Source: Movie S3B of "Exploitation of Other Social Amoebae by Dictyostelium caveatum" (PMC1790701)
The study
The authors mix the social amoeba Dictyostelium caveatum with other Dictyostelid species, mainly D. discoideum, and use live-cell microscopy to examine how the species interact and how starving mixed populations develop.

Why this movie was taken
It follows a starving mixture of 1 D. caveatum per 1000 D. discoideum; a companion movie shows D. discoideum alone. D. caveatum was labelled with Cell Tracker Red. The D. discoideum carry CFP under the prespore promoter pspA or YFP under the prestalk promoter ecmA, so these signals report cell-type-specific promoter activity. Four grey-scale panels: top left appears to be phase contrast; the other three should be CFP, YFP and red fluorescence. They are not labelled; bottom left, already bright in the first frame, is probably red, but this is an inference. Cells lie on Phytagel, 5× objective. Printed clock (apparently h:min:s) runs from 00:00:00 to 64:41:20, about 11 min per movie frame. No scale bar in the frames shown.

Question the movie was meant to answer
How does the mixed population develop over time, do cells move collectively, and whether, when and where are the prespore and prestalk reporters and the red label seen?

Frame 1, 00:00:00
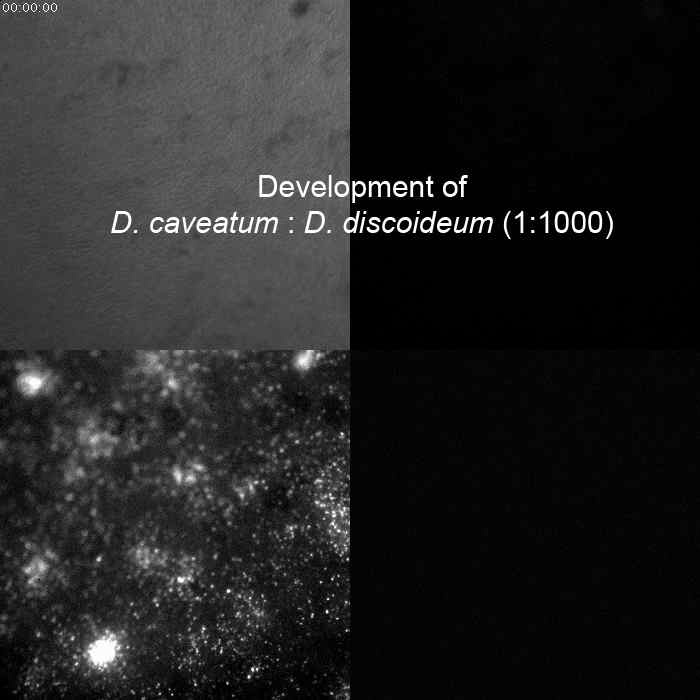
Starving *Dictyostelium discoideum* amoebae are known from other work to relay pulses of cAMP, stream together by chemotaxis, and build mounds that become slugs and then fruiting bodies of stalk and spores. In the mound, cells diverge: future spore cells switch on pspA, reported here by CFP, and future stalk cells switch on ecmA, reported by YFP. *D. caveatum* is also a dictyostelid, but earlier studies show that it feeds on other species' amoebae. The experiment asks whether one such cell per thousand alters the development of its neighbours.

At time zero the population looks undeveloped. The cells form a nearly even lawn in phase contrast, with no clear streams or mounds, and the two panels that should carry CFP and YFP are essentially dark, as expected before cell-type genes are expressed.

The probable red panel shows many specks and several bright clumps, presumably labelled *D. caveatum*. The specks look numerous for a 1:1000 mix, so some may be shed dye, debris or autofluorescent *D. discoideum*, and I would not count them as predators. The clumps probably reflect uneven plating, since no time has passed for recorded aggregation; blur across part of the field also merges neighbouring cells.

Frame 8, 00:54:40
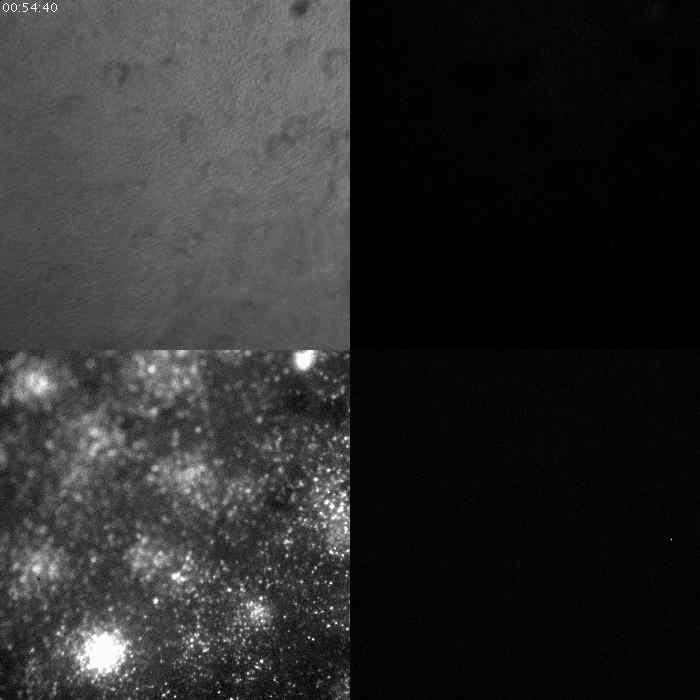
*D. discoideum* is still in the pre-aggregation phase: its lawn remains almost even, with no clear streams or mounds, and sustained CFP or YFP signal is absent. From other work, starving cells typically spend several hours building cAMP receptors and signalling enzymes before they stream, and activate pspA and ecmA around the mound stage. Dark reporters therefore reveal nothing yet about any effect of the predator.

The movie's own labels now name the panels: CFP for prespore *D. discoideum*, YFP for prestalk *D. discoideum*, and Cell Tracker Red for *D. caveatum*. The red-labelled cells are rearranging locally. Several clumps loosen into broader patches, and scattered specks gather into a small, compact cluster over the hour. Motile amoebae probably crawl out of some groups and gather in others, perhaps attracted to one another or to prey. The brightest clump also looks broader, but red rises nearly twofold across the whole field, which a diluting dye cannot explain biologically, so optics probably account for part of that spread. No engulfment can be resolved at this scale.

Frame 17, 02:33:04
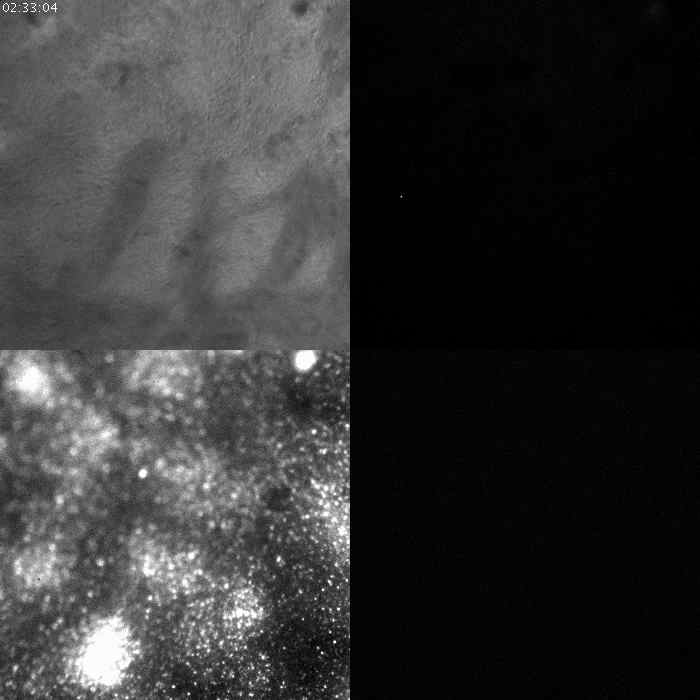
The mixed population is beginning to organise on a scale far larger than a single cell, while its cell-type genes stay silent. Broad, dark bands emerge across the lower half of the *D. discoideum* lawn from roughly 01:05 and deepen steadily. They stay in place, unlike travelling cAMP waves, so cells may be gathering into early streams or aggregation territories. Uneven fluid, gel or condensation could look similar, and the red signal shows no matching bands, so I hold this loosely.

The *D. caveatum* groups keep shifting: the newly formed cluster widens and gains specks, and the brightest clump spreads, consistent with local crawling and gathering. Red is still rising across the whole field, however, so some of the apparent spread is probably optical. One compact, bright object near the centre brightens but barely moves, perhaps a rounded cell or tiny cluster. Feeding remains unresolved.

pspA and ecmA show no sustained activity; isolated single-frame points are not expression.

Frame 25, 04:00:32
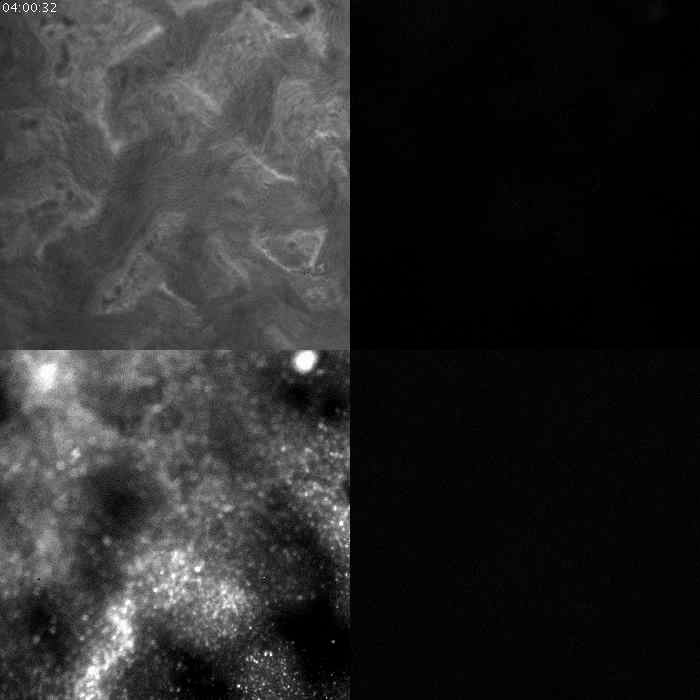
The lawn of mostly *D. discoideum* is breaking up into dense, connected tracts, the clearest sign so far of collective movement. Pale patches open first near the upper edge and right side around 03:05. Between about 03:16 and 03:49 sharp, bright-edged boundaries spread through the field, and fine striations run along many tracts, as if cells were aligned. This fits early streaming by cAMP chemotaxis and cell adhesion, although a cohesive sheet pulling apart under tension could look similar. Phase contrast alone does not settle which areas are cleared.

The red signal is now reorganised on the same scale: dark areas deepen, and the brightest clump stretches into a band roughly along a pale, granular strip, so my earlier lack of matching pattern no longer holds. Labelled cells are probably being carried along or joining in, though thickness and focus also affect brightness. The compact central object fades, perhaps dispersing or leaving focus. Feeding is unresolved.

pspA and ecmA remain without convincing activity, consistent with a pre-mound stage.

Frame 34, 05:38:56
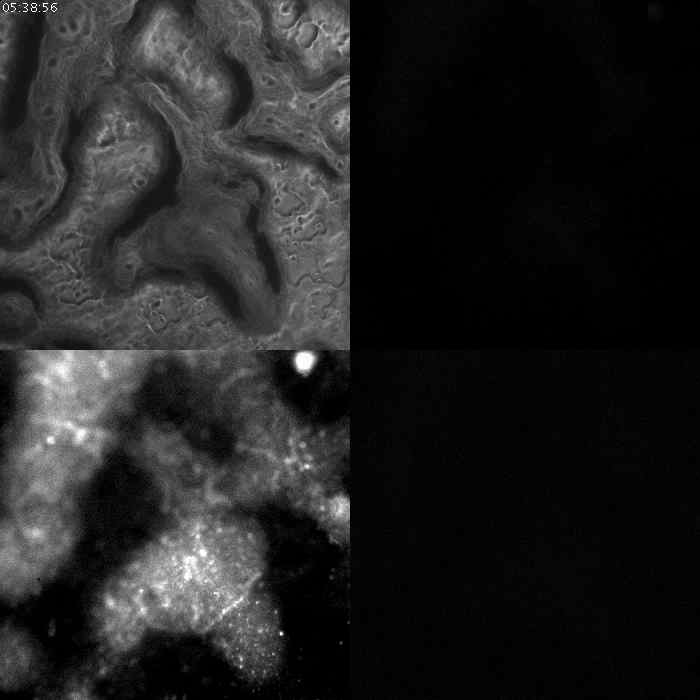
The mixed population is condensing from a sheet into thick, connected aggregates, so the cells are now clearly moving collectively. From about 04:44 the tracts gain deep, dark phase edges, as expected where cell masses thicken, and by 05:06 smooth-sided masses separate patchy ground. The red signal empties from those pale, granular patches and concentrates in the masses, which indicates that the patches are the cleared areas. Chemotactic streaming with cell–cell adhesion probably drives this, though contraction of a cohesive sheet could contribute.

The central lower mass draws in its trailing band and joins the neighbouring speckled cluster, with a bright line, perhaps a fold or seam, appearing between them by 05:28. Labelled *D. caveatum* probably travel inside, but the diffuse glow suggests autofluorescence from stacked cells also contributes. One intense round object stays put as its surroundings clear, so it is probably debris or an immobile clump.

pspA and ecmA still show no convincing activity, and no discrete mounds or engulfment can be made out.

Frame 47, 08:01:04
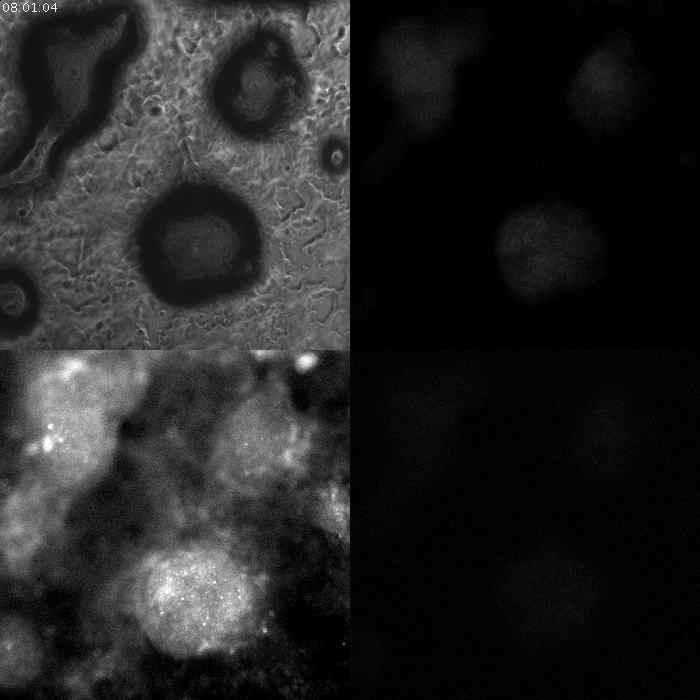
The mixed population has reached the mound stage, so predator cells at this ratio have not prevented aggregation. The connected tracts break into separate masses. The central mass loses its upper bridge, draws in the remaining tail, and is nearly circular by 08:01. The upper-right mound rounds up similarly, while the left one stays elongated with a thinning neck. Cells probably keep moving toward local cAMP centres while adhesion and cortical tension pull each group into a compact, thicker form. In the companion movie of *D. discoideum* alone, mounds are already separate by about 05:00, although starvation may not have begun at the same moment in both.

In the central mound the red seam fades by about 06:55 and specks become spread through the mass. The two joined groups now share one outline, but this does not show that their cells have mixed. Labelled *D. caveatum* probably lie inside, though feeding cannot be seen.

Prespore differentiation is beginning. The movie's own caption marks its start at 06:44, and pspA-CFP then strengthens faintly across all the mounds from about 06:55. ecmA-YFP is barely above background. The control carries the same caption at 05:56, so gene activation is at most modestly late here. No spatial cell-type pattern is evident.

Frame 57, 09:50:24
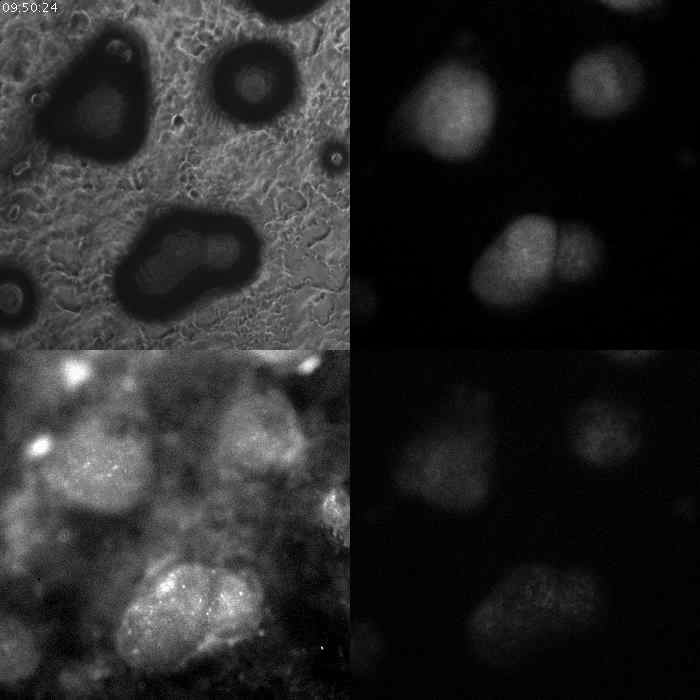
The mounds are now switching on cell-type genes as they compact and reshape. The pspA-CFP signal climbs steadily in every large mound, especially from about 08:55, while the red signal shows no matching rise. Cell piling or autofluorescence alone therefore explains it poorly, and prespore differentiation is the better reading. The ecmA-YFP signal rises later, from about 08:20, and stays faint. It does not simply copy CFP, reaching into the upper end of the left mound where CFP is dim, so early prestalk expression is likely, if still weak.

The left mound draws in its tail, and the upper-right mound becomes rounder. Two intense red clumps remain beside the left mound as it withdraws, so they are probably debris or cells that did not join.

The central mound divides into two unequal lobes. A cleft appears in CFP by about 08:22 and sharpens by 08:55. It may reopen the boundary between the two groups that joined earlier, or the lobes may be organising around separate cAMP centres. No tips or feeding are evident.

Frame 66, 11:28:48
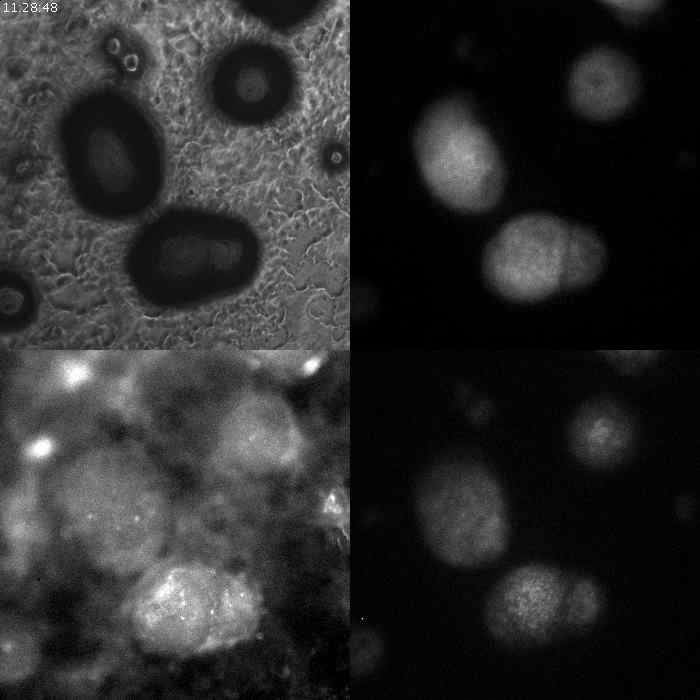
Cell-type differentiation is now convincing, and the first spatial sorting is appearing. The ecmA-YFP signal rises clearly in every large mound, becoming grainy in the central one, as if strongly expressing prestalk cells were scattered among weaker neighbours. In the upper-right mound, YFP gathers at the centre by 10:56–11:17, where the pspA-CFP signal has a small dim core. In *D. discoideum*, prestalk cells sort to the apex, so this could be a nascent tip seen from above, although no protruding tip is resolved.

The left mound elongates and moves almost against the central mound, probably through coordinated cell migration, leaving two phase-bright objects behind. The faint YFP at its former upper end was therefore not a stable prestalk zone.

The central mound's larger lobe pulls in its tail and rounds up; the cleft persists, but separation remains incomplete. Red specks persist inside, so predators may be carried along, with feeding still unresolved. In the companion movie *D. discoideum* alone already extends fingers from its mounds by about 11:00, which none of these mounds does.

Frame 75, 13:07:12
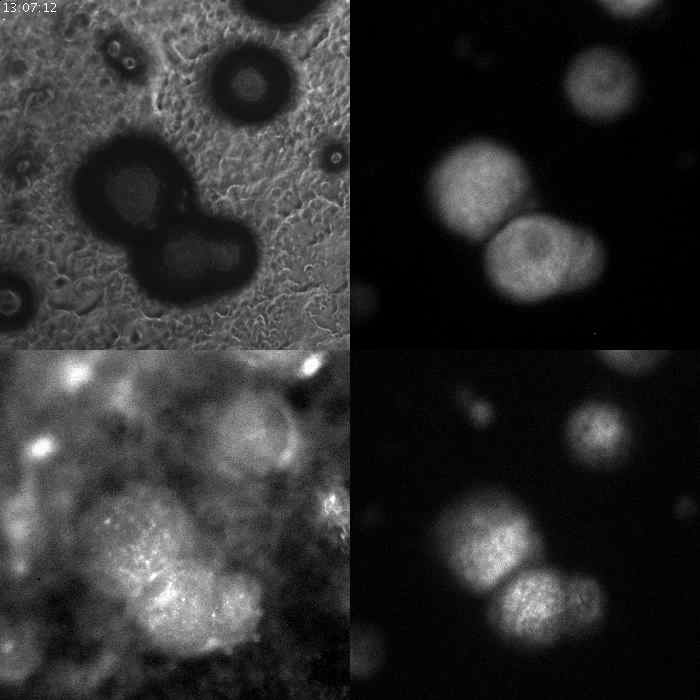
Prestalk gene activity is now rising quickly, and the left mound is gaining polarity. It shortens, becomes rounder and presses against the central mound by about 12:23. Its ecmA-YFP signal, still fairly even then, becomes strongest on the side facing that neighbour between 12:45 and 13:07, while pspA-CFP stays broad. Prestalk cells are probably sorting toward a cue, perhaps cAMP, at the contact, though local induction or a tilted mound could look similar. A dark seam remains in both reporters, so the mounds touch without clearly fusing.

The central mound's larger lobe develops a CFP-poor core, suggesting a cell-type pattern like the upper-right mound's; no tip is resolved. The small phase-bright group left behind gains YFP with almost no CFP, so it probably contains living cells biased toward prestalk fate.

Red specks appear more numerous in the left mound, mostly near the contact. Labelled cells may be crossing from the central mound, but its red signal does not fall measurably, so focus shifts or redistribution within the left mound could explain this as well; feeding remains unresolved.

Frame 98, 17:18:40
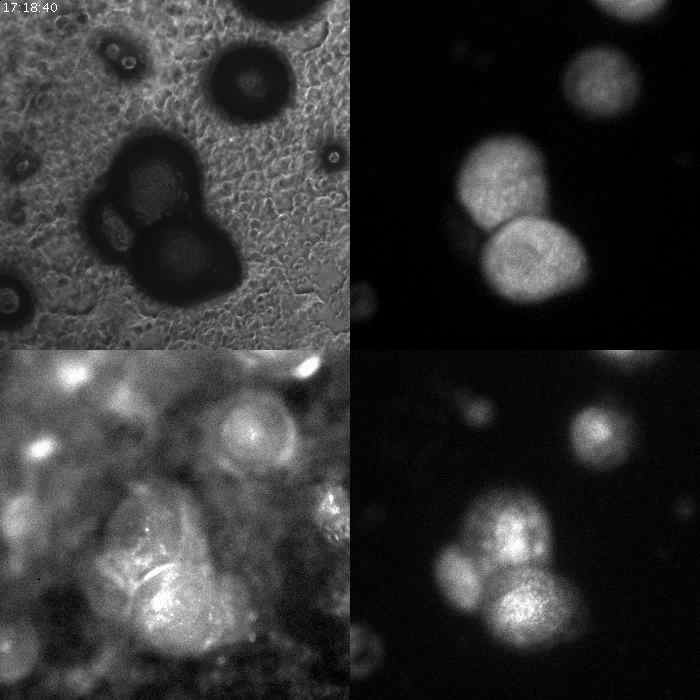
The mounds are sorting their cells further, and prestalk-rich cells are splitting off as a separate group. Beside the junction of the left and central mounds, a small lobe appears around 13:50, is distinct by 14:34 and then enlarges. It has strong ecmA-YFP but almost no pspA-CFP, so prestalk-biased cells have probably been shed or squeezed out there rather than forming a normal tip.

The left mound's YFP shifts from the contact face to a bright core by 14:34, which weakens my idea of a stable contact cue. The upper-right mound's YFP also condenses into a smaller core. The central mound's lobes join into one egg-shaped mass by about 16:34, whereas its seam with the left mound persists.

Red signal now fills the cores of the central and upper-right mounds and marks the seam. YFP bleed-through alone is unlikely, since the YFP-rich lobe stays dim in red. Predators may accumulate there, but thickness could contribute. No slug has formed, although in the companion movie *D. discoideum* alone extends fingers by about 11:00 and crawls as patterned slugs, YFP at the front and CFP behind, by 15:18. The mounds are therefore already arrested by comparison.

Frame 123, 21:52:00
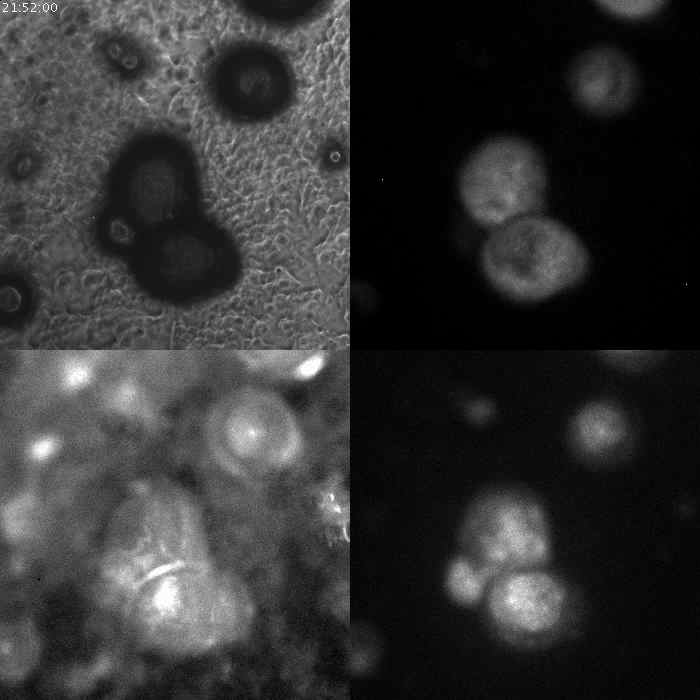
The mounds have stalled in shape while their interiors keep changing: over 4.5 hours none moves off, elongates or raises a clear tip, and the joined pair only compacts, by about 10% in outline. In the companion movies *D. discoideum* alone is already raising fruiting bodies by 17–21 h, so arrest in the presence of the predator is now the firm reading.

Prey reporter activity also peaks and turns over here. After a maximum near 19:00, pspA-CFP falls by a quarter to two fifths in all three large mounds by 21:52, whereas ecmA-YFP and red fall less. In the central mound the CFP loss is deepest in a broad core from about 20:24, where YFP smooths into a well-bounded disc and the red signal condenses from scattered specks into a compact patch. Prespore cells may be displaced outward, lose pspA activity or be eaten there; no engulfment is resolved, and bleaching could contribute to the general fall.

The upper-right mound's YFP core broadens and dims as a CFP-bright centre appears from about 19:30, so my nascent-tip reading there now looks wrong. The prestalk-rich lobe shrinks to a small round group, probably by compacting or losing cells to its neighbours. The red-marked seam persists.

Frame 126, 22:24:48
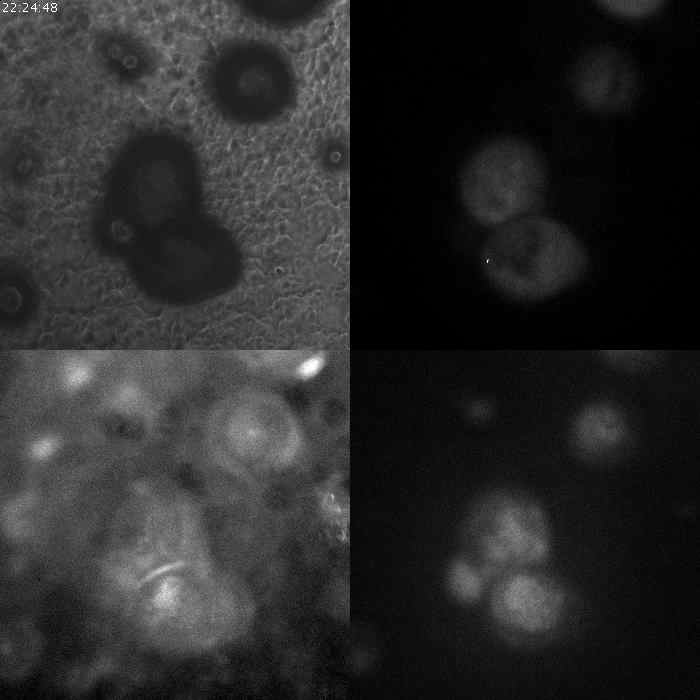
The mounds hold their arrested form over this half hour: none migrates, elongates or raises a tip, and the red-marked seam still separates the left and central mounds. The pspA-CFP, ecmA-YFP and red signals all fall together, while phase contrast also fades and round dark spots start to show in red away from the mounds. Condensation or fogging in the light path therefore probably explains much of the loss, and I would not read it as promoters shutting off or cells dying.

Patterns within a mound are safer evidence. In the central mound the CFP-poor core persists, at about four fifths of its surroundings, overlapping the YFP-rich disc and the compact red patch. Prespore cells or their pspA activity therefore remain depleted where labelled *D. caveatum* probably gather. Local predation fits, but so does prestalk sorting, and no engulfment is resolved. In the upper-right mound the CFP-bright centre becomes less distinct, perhaps through cell rearrangement, though the dimmer signal makes this uncertain.

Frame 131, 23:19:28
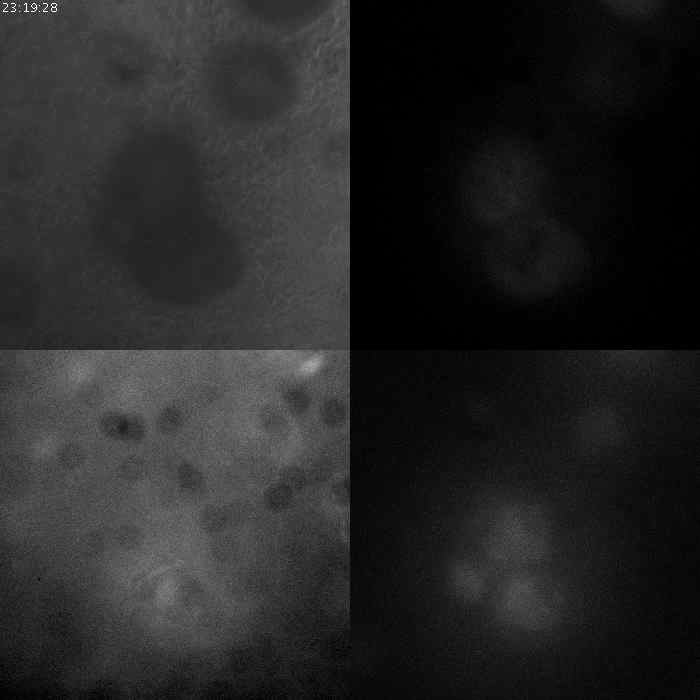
The mounds show no developmental change that can be trusted over this hour: the joined left and central pair and the upper-right mound keep their outlines and positions, and none raises a tip or migrates. The arrest therefore appears to continue.

Between about 22:46 and 22:57 the pspA-CFP, ecmA-YFP and red signals all fade and blur, while the surrounding ground loses its phase texture. So sudden a loss in every channel points to fogging or defocus, probably condensation, rather than promoters shutting off or cells dying. The red background stays hazy rather than simply darkening, which fits scattered light better than a weaker lamp. The round dark spots now standing out in red match no cell groups in phase, so they are probably optical too, not clearings made by predators.

The central mound's CFP-poor core, its YFP-rich region, the compact red patch and the seam all remain faintly visible, so the internal pattern probably survives. Predator movement and feeding cannot be judged.

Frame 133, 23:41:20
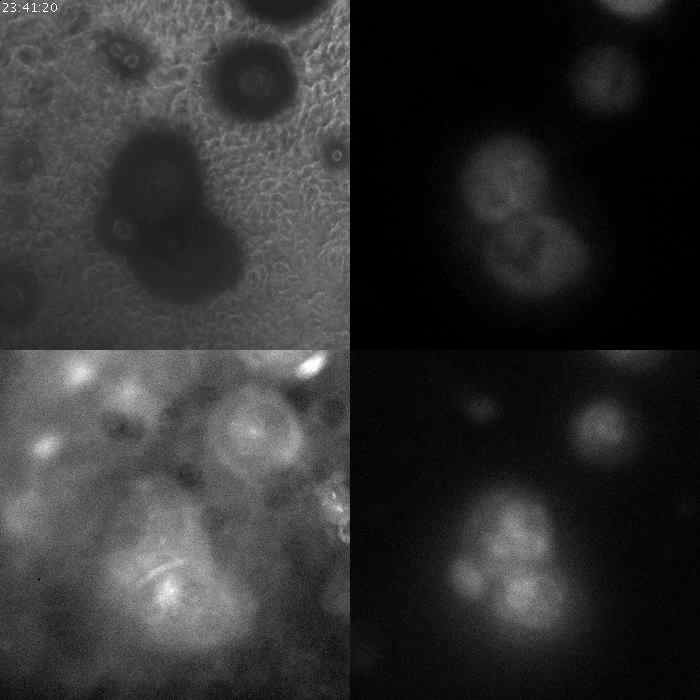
The mounds appear to have kept both their arrested form and their internal cell pattern through the obscured period. The pspA-CFP, ecmA-YFP and red signals all return within about 20 minutes, along with the ground texture. The upper-right mound reappears first, by 23:30, and the joined pair by 23:41. Clearing condensation explains this better than promoters switching back on, and the fading round dark spots in the red signal fit that reading.

The central mound still has a CFP-poor core that largely overlaps strong YFP and a compact red patch, so prestalk cells and labelled *D. caveatum* probably still occupy a prespore-depleted interior. Sorting and predation both remain possible. The red seam and the small YFP-rich, CFP-poor lobe also persist. The upper-right mound keeps a red spot near its centre, perhaps clustered predators, although thickness or optical effects could contribute. No mound has raised a tip or migrated, and no engulfment is resolved.

